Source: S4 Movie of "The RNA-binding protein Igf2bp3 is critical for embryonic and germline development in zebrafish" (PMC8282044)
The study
The authors make and analyse zebrafish igf2bp3 mutants (retroviral insertions and a CRISPR deletion) and examine early embryos, the germline and adult sex ratios. Primordial germ cells (PGCs), the precursors of the gametes, normally migrate through the embryo to the gonadal ridges.

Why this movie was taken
It is part of the live imaging of PGC migration, in which wild-type and mutant cells are tracked. It shows a maternal-zygotic igf2bp3 la659Tg insertion mutant embryo at bud stage (about 10 hours after fertilisation). PGCs are labelled by a GFP-nos1 3'UTR reporter, shown in grey. The coloured circles, numbers and trails are tracking marks added afterwards (the methods name the MTrackJ plugin), not fluorescence. Single panel; by the methods, spinning disk, 20X objective, maximum projections of 1 µm z-steps, one stack per minute for 60 min (60 frames here). No clock or scale bar is visible in the frames supplied; the embryo's orientation is not stated.

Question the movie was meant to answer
How do individual PGCs move over this period in the mutant embryo, in path, direction and net distance?

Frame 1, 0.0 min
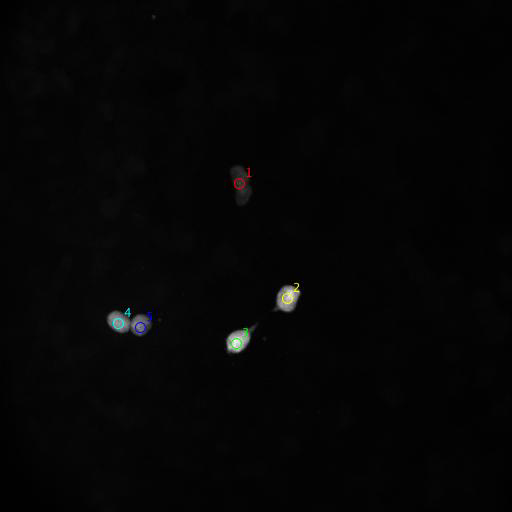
Primordial germ cells (PGCs) in zebrafish are specified by inherited maternal germ plasm and then crawl individually through somatic tissue. In wild-type embryos they move by pressure-driven blebs, alternating directed runs with tumbling pauses, while Cxcl12a, read through Cxcr4b, biases them toward intermediate targets and eventually the gonadal ridges. The nos1 3'UTR confines GFP to them, because somatic cells clear such transcripts, partly through miR-430, while PGCs protect them; the surrounding tissue is accordingly almost dark. This embryo lacks normal maternal and zygotic Igf2bp3, an RNA-binding protein, so the tracks test whether its PGCs still travel persistently.

At bud stage, five tracked PGCs are scattered rather than gathered in one cluster. Cells 2 and 3 are polarised, each with a thin process pointing toward the other; these could be retraction fibres, protrusions or remnants of a former contact, and one frame cannot say which end leads. Cells 4 and 5 touch and are rounded, consistent with a pause or tumble. Cell 1 is elongated with a narrow waist, perhaps squeezing between neighbours or dividing, or it may be two overlapping cells. Its weak GFP could mean less reporter or a deeper position. No movement can be judged yet.

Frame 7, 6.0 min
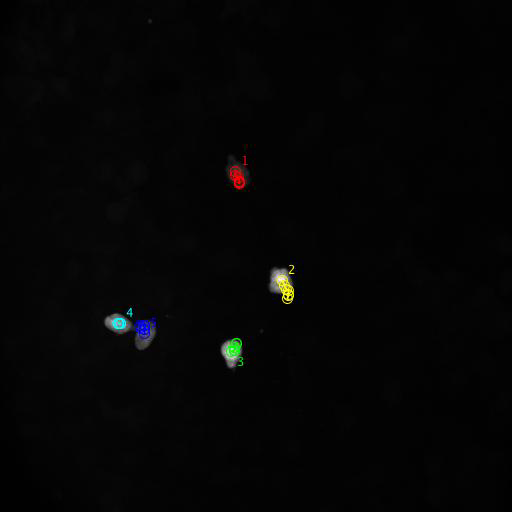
The mutant PGCs can polarise, protrude and shift their bodies, so loss of Igf2bp3 has not abolished basic motility here. Cells 2 and 3 move apart as each loses the thin process that pointed toward the other. Cell 3 pushes out its opposite end by 2 min, before that process disappears, so retraction fibres or remnants of contact now seem likelier than leading protrusions. Cell 2 travels farthest, nearly one cell diameter. By 6 min its outline is lobed, suggesting several competing blebs, where myosin-driven pressure probably pushes membrane off the cortex, and perhaps the start of a tumble.

Cell 1 draws in its rear half and becomes a single compact body, making division unlikely, then advances slightly with a tapered front. Cell 5 extends obliquely away from its neighbour, but its rear stays against cell 4, which elongates without advancing; adhesion may be holding the pair. Uniform tissue or stage drift cannot explain these opposing movements. Six minutes is too short to judge guidance.

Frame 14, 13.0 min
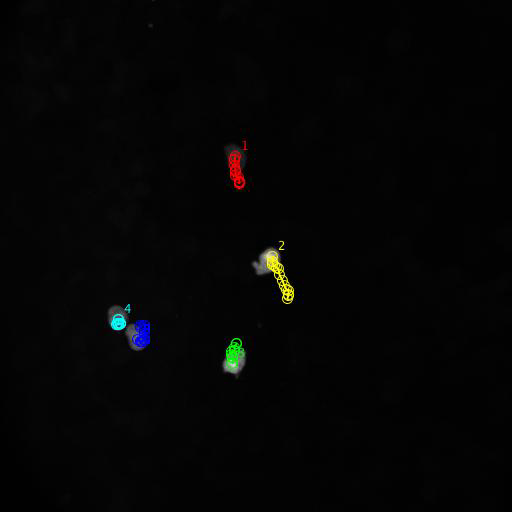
The mutant PGCs now differ in how persistently they move: some hold a heading while the touching pair turns locally. Cell 2 resolves the lobed shape of 6 min into a single elongated axis by 7 min and keeps its course, so that shape did not begin a tumble as I suggested. It then slows and, from 10 min, grows a side process while its body still edges forward. This may be a competing protrusion or a retracting tail. In total it gains about one cell diameter.

Cell 1 advances in steps on a roughly parallel path, carrying a thin front process from about 8 to 12 min that is gone by 13 min. Cell 3 goes the opposite way, its body filling in behind the tapered protrusion of 7–8 min, as expected if cytoplasm flows into a stabilised front.

Cells 4 and 5 lose the thin link still visible at 8 min, consistent with released adhesion. Cell 4 rounds up, then extends away from cell 5, while cell 5 turns back toward its neighbour and gains little distance. Without wild-type tracks or known orientation, these diverging headings cannot be called misguided.

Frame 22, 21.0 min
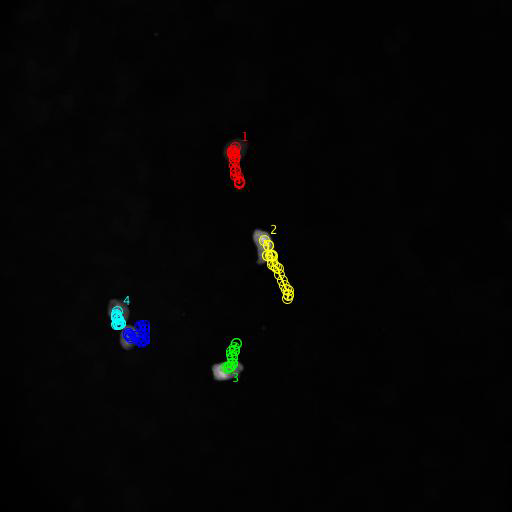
The mutant PGCs are alternating pauses with renewed polarity, as in the run-and-tumble pattern known from wild type. Cell 2 nearly stalls until 18 min while its side process persists without drawing in the cell body. By 20 min that process is largely gone and a tapered front extends close to the old heading, and by 21 min the body has filled in behind it. This fits a competing protrusion losing to one dominant front, though the process may partly have been folded into the trailing rear.

Cell 3 instead repolarises: from 16 min it widens across its former path, and by 21 min most of its body lies to one side, so its track bends sharply. Either a new internal axis or a local tissue barrier could cause this. Cell 1 barely advances.

Cell 5 reaches toward cell 4 and appears to touch it again from 14–16 min, so their earlier separation was only temporary. Cell 4 still edges away, while cell 5 later bulges in the opposite direction; in projection, contact may be overlap in depth.

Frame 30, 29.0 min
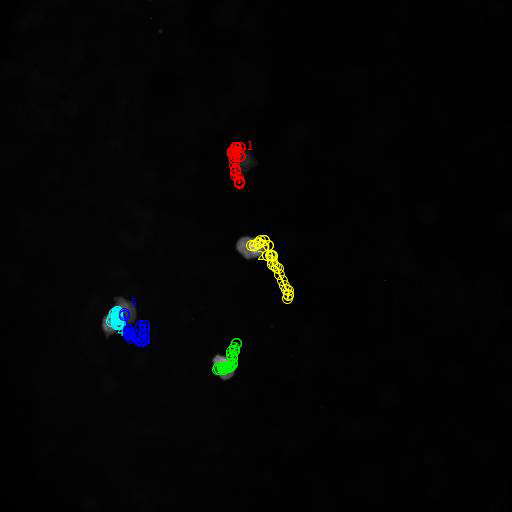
The mutant PGCs have entered a phase dominated by reorientation, so they remain motile but convert little of that activity into net distance. Cell 2's renewed front at 21 min, which I took as one dominant front, does not last: by 24 min the cell lies almost at right angles to its old path, then rounds up and only creeps along the new heading. It probably lost one polarity axis and built another, as in a tumble, although steering by a local cue would look similar.

Cell 3 extends sideways until 24 min, shortens, and by 28 min stretches across that path. Dim cell 1 turns aside and then doubles back.

Cell 5's outward bulge disappears. It elongates alongside cell 4 by 24–26 min and lies beside it by 28 min, while cell 4 shifts the other way. They probably slide past each other, through contact or at different depths; overlap makes their identities less certain. Without wild-type tracks, this turning cannot be assigned to Igf2bp3 loss.

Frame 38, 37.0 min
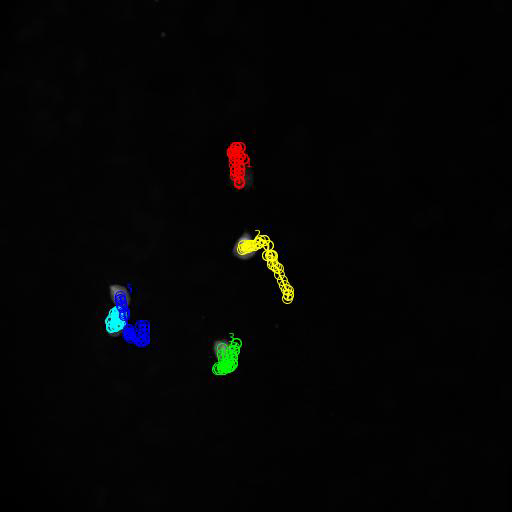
The mutant PGCs are motile but, except for cell 5, mostly retrace or stall, so path length grows faster than net displacement. Cell 5 makes the clearest run: it elongates along cell 4, hooks its front away by 32–33 min, then draws its body forward and ends with a pointed leading tip. Two bodies extending in opposite directions at 32–34 min support the sliding-past reading, though an identity swap during the earlier overlap remains possible. Cell 4's extension does not become travel; it shortens after 34 min and the cell stays near its old site.

Cell 3 dwells until 34 min, then moves back toward its starting level by 36–37 min, probably after building a new front. Cell 1 also returns close to its start. Cell 2 creeps until about 34 min with a tapered front, then rounds up and by 37 min pushes a small tip out across that path, close to the heading of its first run. It has probably lost one front and is building another, as at the end of a tumble. Such reversals could reflect weak directional bias, tissue barriers or ordinary tumbling near a target; these tracks alone cannot separate them.

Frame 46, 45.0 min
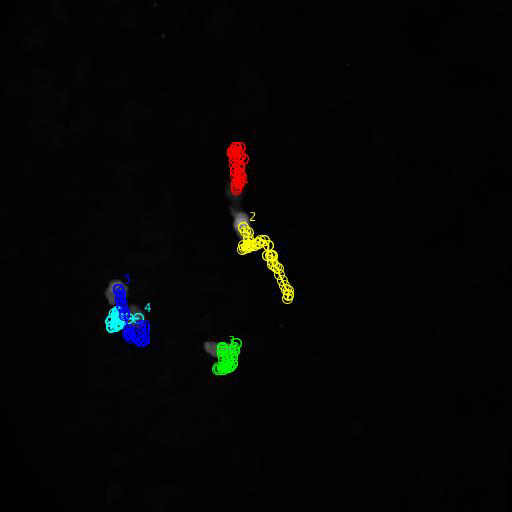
The mutant PGCs move from stalling into new runs, so the pauses were reversible and the polarity machinery still works. The small tip cell 2 had at 37 min becomes its new front: it lengthens minute by minute into a long taper by 40 min, the cell narrows, and its body then moves up behind it, close to its original heading. Internal memory of polarity or a persistent external cue could restore that course.

Dim cell 1 passes its starting level in the opposite direction and by 44–45 min sends a faint extension toward cell 2's tip. They may be about to touch, but could lie at different depths.

Cell 4 now does travel: after 40 min it leaves its old site and moves more than one cell diameter, across the path cell 5 vacated. Cell 5's pointed tip swells into a rounded, bleb-like front, then a side bulge forms and the cell becomes lobed and nearly stationary, suggesting a tumble. Cell 3 makes competing protrusions at 42 min; one prevails and the body shifts sideways into it. The headings still share no common direction.

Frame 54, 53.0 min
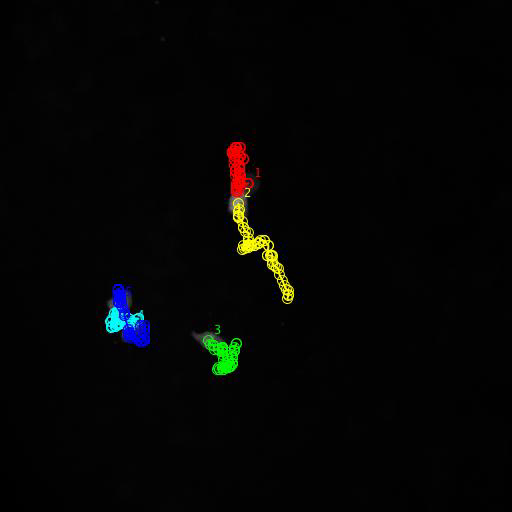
The mutant PGCs are splitting into two behaviours: cells 2 and 3 turn polarity into forward travel, while cells 4 and 5 give back recent gains. Cell 2 draws in its pointed tip by about 49 min, pauses as a smooth oval, then advances again after 50 min on nearly the same heading. It now occupies the place dim cell 1 held, while cell 1 has moved aside and partly back. Contact may have redirected cell 1, but it could equally have turned on its own, or the two may lie at different depths.

Cell 3 shows the cycle most clearly: it rounds up around 48 min, tapers again at 49 min, moves its body forward, and by 53 min has a long thin leading process. That brief rounding reset its front without losing direction.

Cell 5 does not leave after its lobed pause; its body slips back toward cell 4. Nearby somatic cells drift at a comparable pace, so the unpolarised cell may partly be carried. Cell 4 reverses too: its edge leaves the place it had reached by 49 min and reappears farther from cell 5, where cell 5 itself had been around 20 min, though the trails hide most of its body. Persistence thus varies between cells in the same mutant embryo, so Igf2bp3 loss does not impose one uniform motility state.

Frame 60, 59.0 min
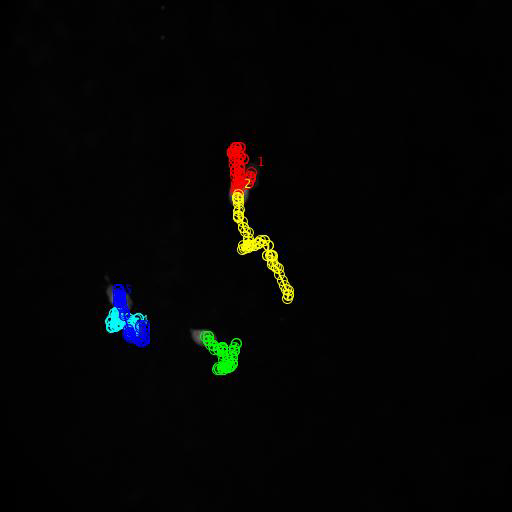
The mutant PGCs end the hour still able to build new fronts. Cell 5 changes most: it stays rounded until about 55 min, then extends away from cell 4 and by 59 min carries a thin pointed tip. Its slip back was therefore a pause before repolarising along its earlier heading, though its body has barely followed. Cell 3's long process gives way to a blunter front after 55 min as its body moves forward, probably by cytoplasm flowing into it.

Cell 2 advances until about 55 min, then nearly stalls as a compact oval, while dim cell 1 edges away, which fits mutual crowding or independent turning. Cell 4 shows little net travel, though trails hide it.

Over the hour, cell 2 covers about five cell diameters with one major detour; cell 5 gains just under two, and the others' winding paths yield less. The faint somatic cells around and beyond cells 4 and 5 drift toward the middle of the group, yet cell 5 ends displaced against that drift, so it crawled rather than rode the tissue if both lie in one layer. Loss of Igf2bp3 thus permits sustained migration in at least one cell; whether the poor progress elsewhere is a mutant defect needs wild-type tracks.

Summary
PGCs crawl individually through somatic tissue. In wild type, myosin-driven pressure inflates blebs, polarised runs alternate with tumbles, and Cxcl12a biases the route; PGCs can polarise and move even without that cue (PMC8260996). Here five PGCs without normal maternal or zygotic Igf2bp3 still polarise, protrude and move. Cells 2 and 3 separate from 0–6 min; cell 2 runs until about 13 min, stalls, turns nearly at right angles by 24 min and creeps until about 34 min. From 37 min it builds a new front close to its old heading and runs again, slowing after 55 min. Cell 3 reverses and turns sharply before a steadier run from about 42 min. Cell 5 slides past cell 4, runs around 32–37 min, slips back, then repolarises by 59 min. Dim cell 1 goes out, returns past its start, and turns aside as cell 2 arrives. Cell 4 makes one short move after 40 min and reverses. Runs and pauses fit known PGC behaviour, but blebs and actomyosin were not labelled.

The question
The movie answers this partly. Comparing 0 with 59 min, cell 2 has the longest and straightest path, about five cell diameters net, with one detour visible at 29 min. Cells 5 and 3 gain just under two and about one and a half diameters; cell 3's path is hooked. Cell 1 doubles back and nets under one. Cell 4 probably also nets under one, less certainly because trails hide it and its overlap with cell 5 (29 min) makes both identities uncertain. Depth is lost and orientation is unknown. In the companion wild-type movie (S2), tracked PGCs gain about three to eight diameters on roughly parallel paths to the midline, and the tissue around them shifts the same way; here headings diverge and four of five cells gain little. But PGCs in another mutant embryo (S3) also gain about five to eight diameters toward the midline, so one embryo with five cells cannot establish a defect.

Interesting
1. PGCs may move against the tissue. Somatic cells around and beyond cells 4 and 5 drift toward the middle of the group by roughly two to three and a half cell diameters over the hour, while cell 5's net move and cell 3's late run go largely the other way. Those two headings align only loosely with cell 2's, and that drift cannot explain the alignment. This may be convergence toward a midline that these PGCs fail to follow. Moderate confidence in the drift, low in its meaning: projection may mix layers. Test: label and track somatic nuclei at PGC depth in wild type and mutant, and deplete Cxcl12a.

2. PGCs may influence each other. Cell 1 turns aside as cell 2 approaches (45–53 min), which could be repulsion. Cells 4 and 5 stay within about two cell diameters all hour but break contact at about 9 min and again by 42 min, so lasting adhesion is unlikely. Low confidence, because projection cannot prove contact. Test: membrane label, full z-stacks, and ablation of one partner.

3. Reporter signal differs between cells and fades. Cell 1 is dim at 0 min, and all cells are dimmer by 59 min. The companion wild-type and mutant movies fade too, so fading is not peculiar to this embryo; bleaching is likeliest, and depth or declining reporter could add. Cell 1 may have inherited less germ plasm or reporter. Test: vary exposure, and measure germ-plasm transcripts by in situ hybridisation.

